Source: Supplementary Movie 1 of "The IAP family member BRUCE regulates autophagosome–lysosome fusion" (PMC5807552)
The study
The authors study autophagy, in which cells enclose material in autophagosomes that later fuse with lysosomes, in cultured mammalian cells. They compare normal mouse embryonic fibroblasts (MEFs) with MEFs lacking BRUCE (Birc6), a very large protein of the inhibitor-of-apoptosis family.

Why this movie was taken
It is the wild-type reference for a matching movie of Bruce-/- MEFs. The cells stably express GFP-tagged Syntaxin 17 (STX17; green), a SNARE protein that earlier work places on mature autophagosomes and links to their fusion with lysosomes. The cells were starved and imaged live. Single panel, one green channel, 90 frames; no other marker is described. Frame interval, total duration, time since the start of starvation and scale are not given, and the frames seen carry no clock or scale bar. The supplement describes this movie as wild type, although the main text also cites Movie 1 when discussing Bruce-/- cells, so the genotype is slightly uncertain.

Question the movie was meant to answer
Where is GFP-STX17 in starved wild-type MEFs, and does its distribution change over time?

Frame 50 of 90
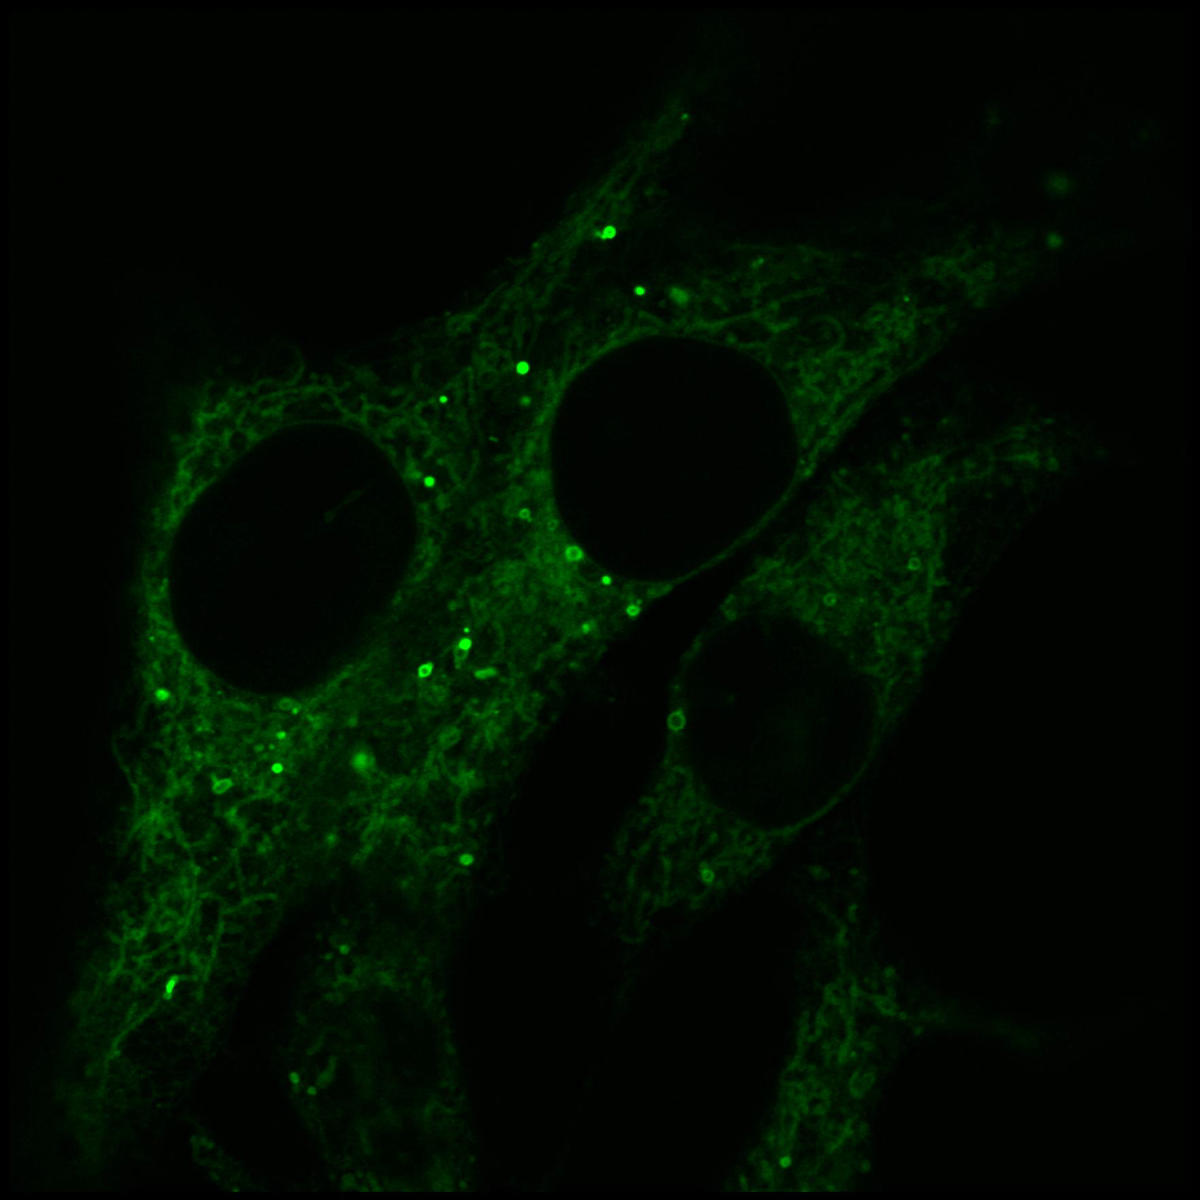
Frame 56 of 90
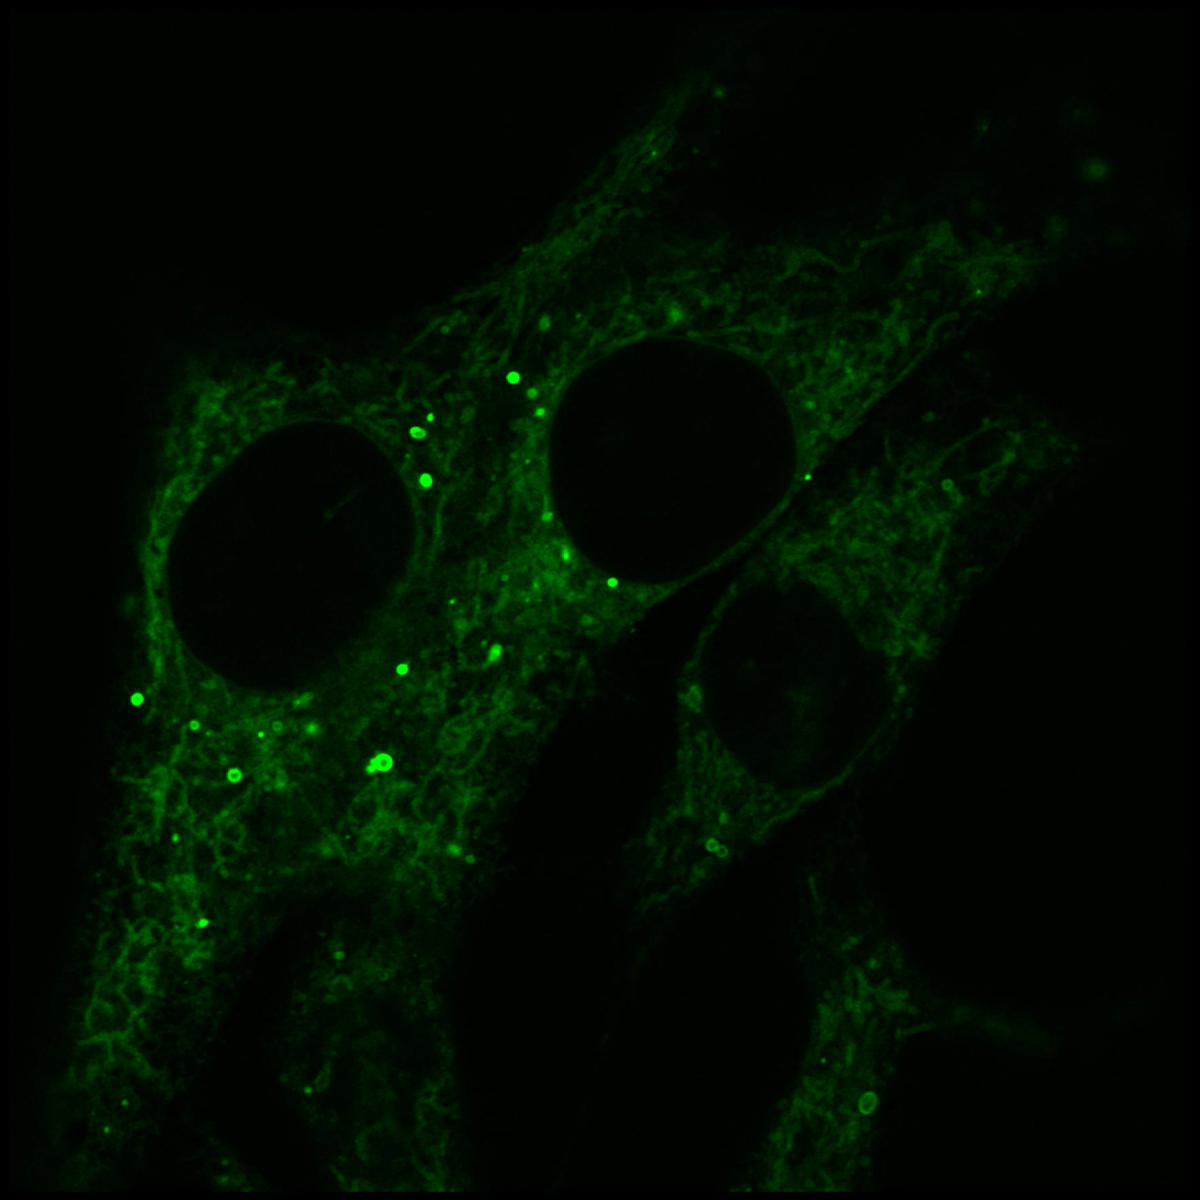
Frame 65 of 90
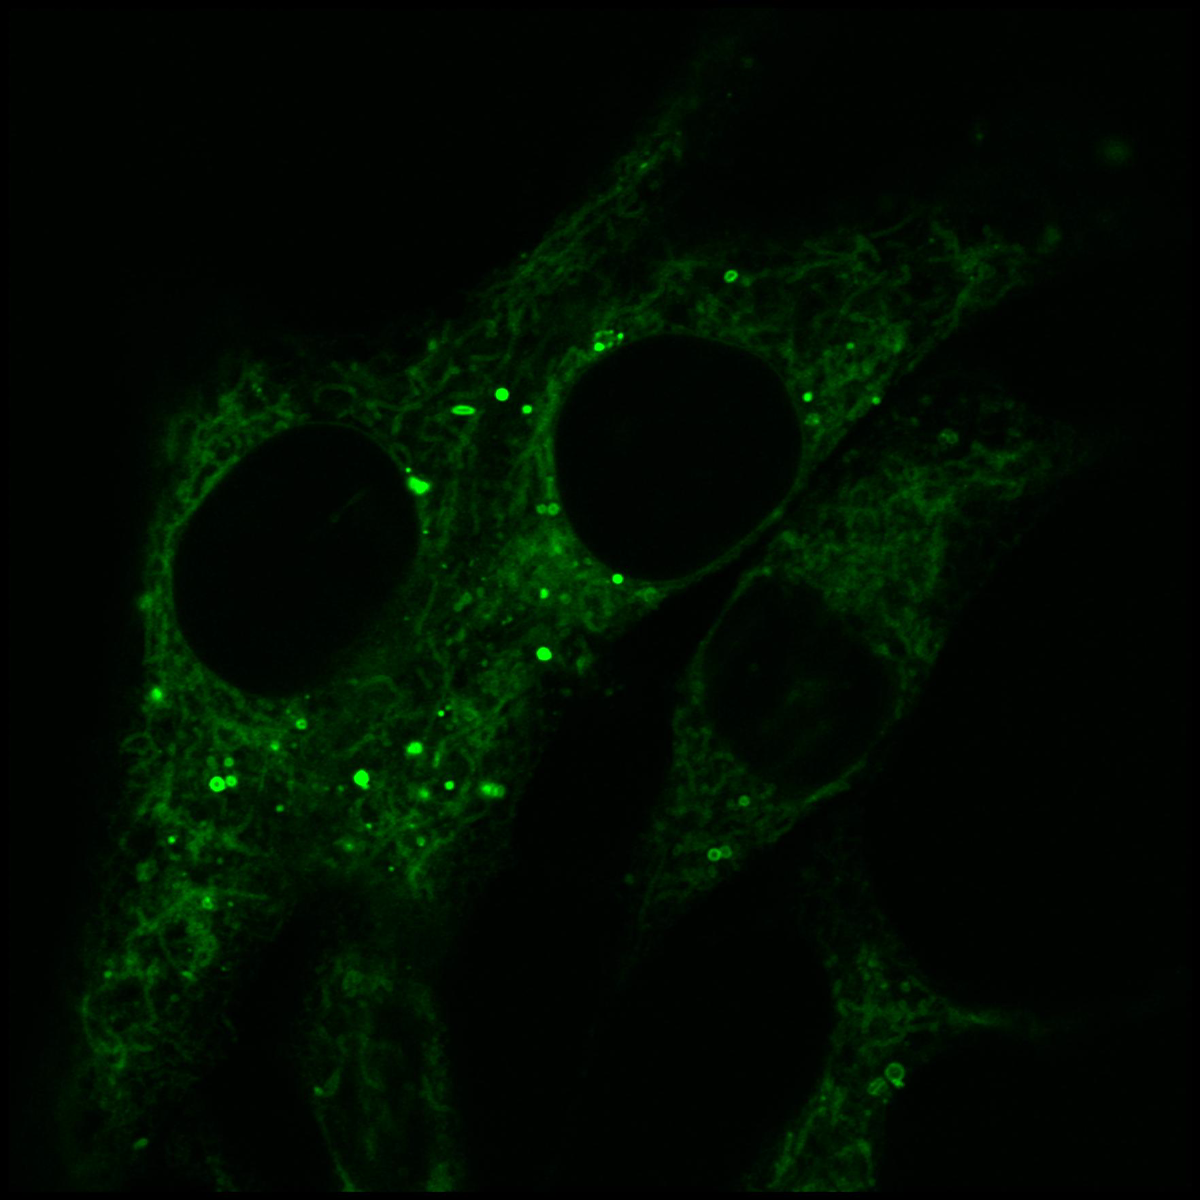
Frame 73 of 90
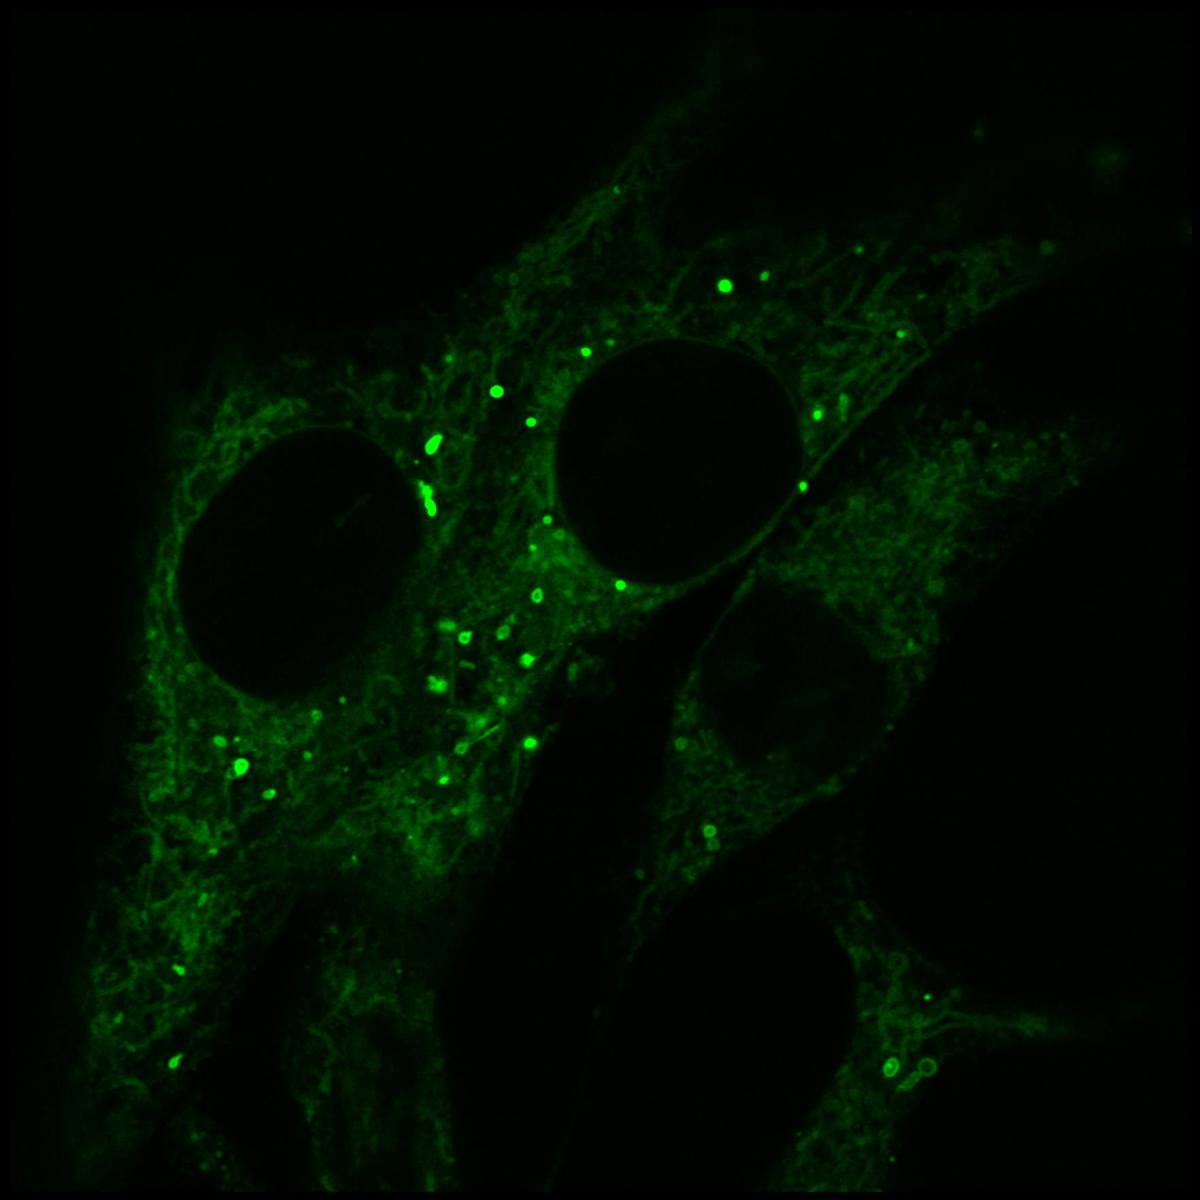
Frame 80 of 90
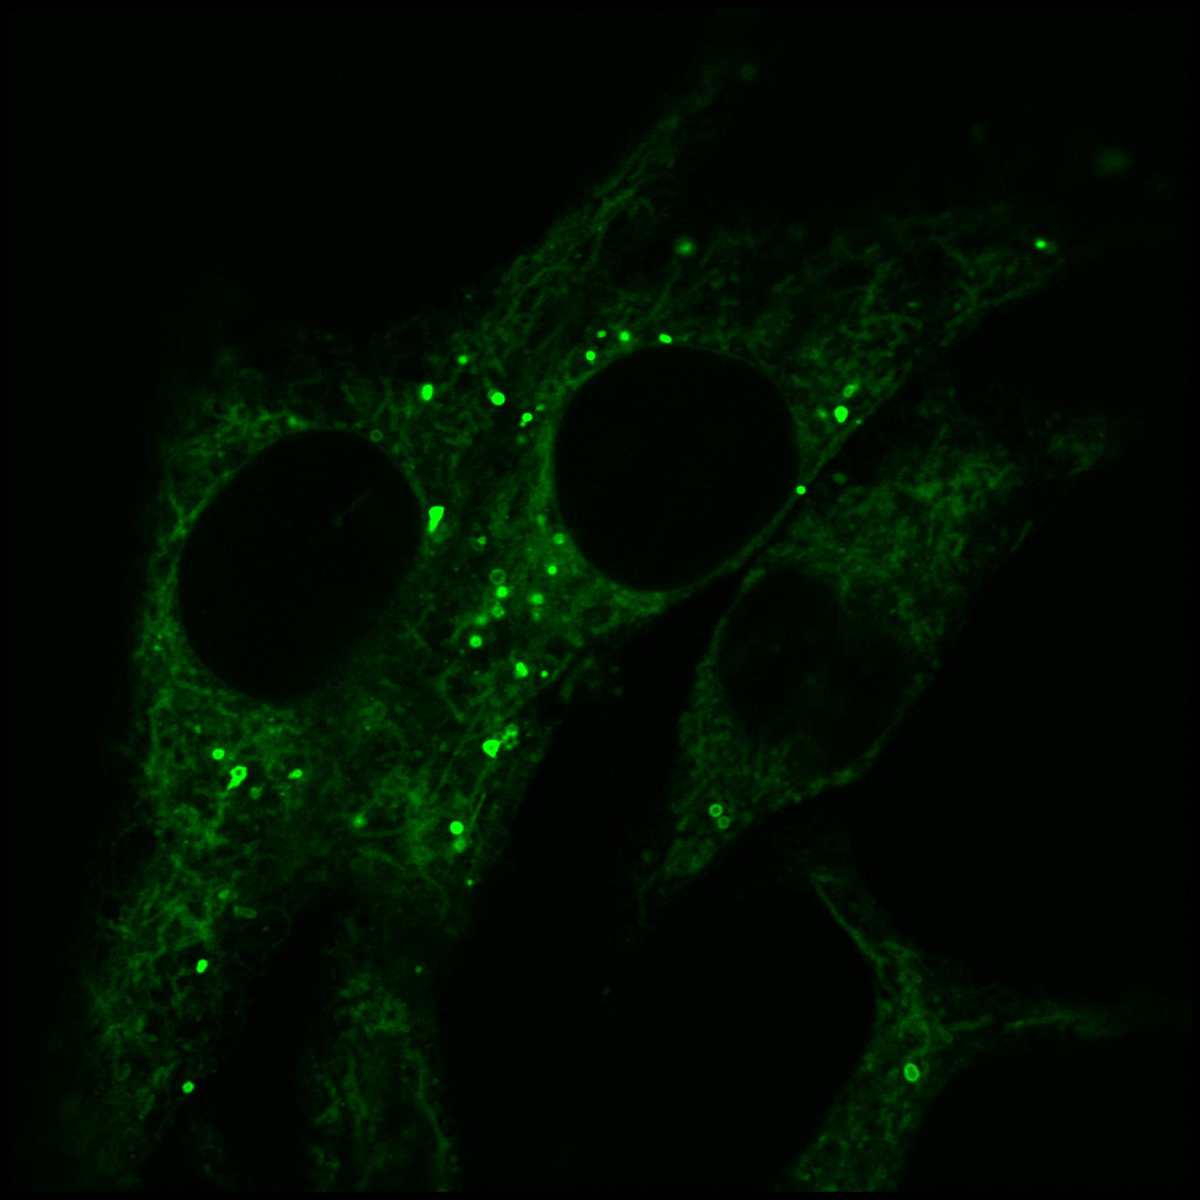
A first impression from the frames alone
Strings of tiny STX17 dots and tails extend from bright bodies, a candidate for STX17 leaving on tubules. Frames: at 59 a row of small dots and a tailed spot lie beside the thick-ringed body. At 62 the row runs roughly straight toward a second bright body, with a faint thin line just below it. At 64 it is an irregular streak, and at 65 separate dots. The envelope clump also tapers into small dots at 67. Established: STX17 leaves autolysosomes, and sorting-nexin-dependent recycling of STX17 from autolysosomes through tubules has been reported. Inference: the rows could be tubules or tubule fragments carrying STX17 off a fused vesicle, so release would be by export as well as diffusion. The notes read these dots only as small vesicles arriving and tethering. Independent small autophagosomes on one microtubule would look similar.

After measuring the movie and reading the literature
Dots and tails beside STX17 vesicles in starvation
In one starved mouse fibroblast, small STX17 dots and streaks appear where several bright vesicles crowd together; the only two dots that could be followed were there first, so the movie does not show STX17 being carried away on tubules, though it cannot rule it out.

What could not be tested comes first. Export on tubules needs dots followed outward, body signal falling as they leave, a lysosome marker, and loss of the sorting nexins. The string dots cannot be linked between frames, the bodies are clipped, and there is one channel. This movie therefore cannot prove or exclude export.

The structures are real. In one cell, compact spots around the thick-ringed body peak at frame 61, with streaks at 61 and 64, and drift is negligible. Frames between those first seen change the reading: several bodies meet, overlap and part. Signal in the area climbs from about 81k at frame 54 to 150k at 61, so material is arriving, although a small loss from a clipped body would be hidden.

At the nuclear envelope, 2 of 2 dots that could be followed were present before the clump came into focus at frame 65, and 1 of these reached it. Against this, new dots lie beside the clump in frames 68-71 and could have been shed; their links are ambiguous.

Across the wild-type movie, detached dots are no commoner near bodies than expected from other frames, with all implanted dots recovered. Bruce-/- dots fall below their own null, so wild type is relatively richer, and merged dots are masked in both. A body-relative measure finds protrusions on 173 of 1515 wild-type and 186 of 1780 Bruce-/- body-frames; these are repeated views of a few cells in one movie each and include touching neighbours. An earlier fixed-threshold count found more tails in wild type at one setting and not at another. I take no genotype difference as shown.

Two tails look genuine: wild type at frame 76, gone by 78 with about 16% less local signal and no fragment seen, during a scan-line artefact; and one Bruce-/- ring in frames 6-12. Neither vesicle is identified as an autolysosome.

The source paper shows STX17 bodies and small dots in Fig. 6b but no tails, and its searched text and supplements do not mention them. STX17 retrieval by sorting nexins is already described (review); the primary paper could not be opened. I judge this string to be vesicle crowding, about 65% likely, with export about 12%. Both are ordinary or already in print. Faster, unsaturated imaging with LAMP1 and sorting-nexin loss would decide.

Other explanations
1. Export of STX17 from autolysosomes on tubules, about 12%. For: streaks and bridges; new dots beside the clump in 68-71; signal down about 16% as the frame 76 tail vanishes; more WT tails at threshold 40; STX17 retrieval is in print. Against: 0 dots shown moving outward; 2 of 2 traceable dots are older; signal rises at the string; body-relative tails are 11.4% in WT and 10.4% in Bruce-/-, though partial fusion in Bruce-/- weakens this.
2. Real protrusions of unfused vesicles, or attached ER or mitochondrial tubule, without export, about 15% for the main string, more likely for the tails at WT frame 76 and Bruce-/- frames 6-12. Against for the string: separate spots at 62 and 65.
3. Imaging artefact alone, about 8%. For: clipping, defocus of the clump, comb at 74-77. Against: frames 59-67 are not comb outliers and the spots are compact and bright.

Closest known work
Nearest opened: PMC10968809 (review, passages). It states that Rab32/Rab38 promote STX17 retrieval from autolysosomes through SNX4, SNX5 and SNX17 (citing Wu et al. 2024). Same: the process proposed. Differs: identified autolysosomes and perturbations there, one unmarked channel here. Left as new: nothing established. Wu et al. 2024 (PMC10849919): tried, not in the open collection, so whether it shows STX17 tubules is unchecked. PMC7888711 (passages): SNX4 recycles ATG9A from autolysosomes; different cargo. PMC6697732 (passages): autolysosome tubulation by WHAMM; no STX17 match returned. PMC11152571 (passages): STX17 recruitment. PMC6422071 (passages): STX17 SNARE partners. PMC12491506 (passages): only cites Wu et al.

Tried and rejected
No calls remained for further tests. Fixed-threshold shape counts were set aside because they are confounded by the STX17 network, touching vesicles and brightness, but they disagree between thresholds and one favours WT. A body-relative measure with implanted tails replaced them; it still counts neighbours. Tracking string dots outward failed because steps are as large as spacing. Body-loss v. dot-gain failed because bodies are clipped and cross the box edge. Drift rejected. First protrusion script returned nothing.

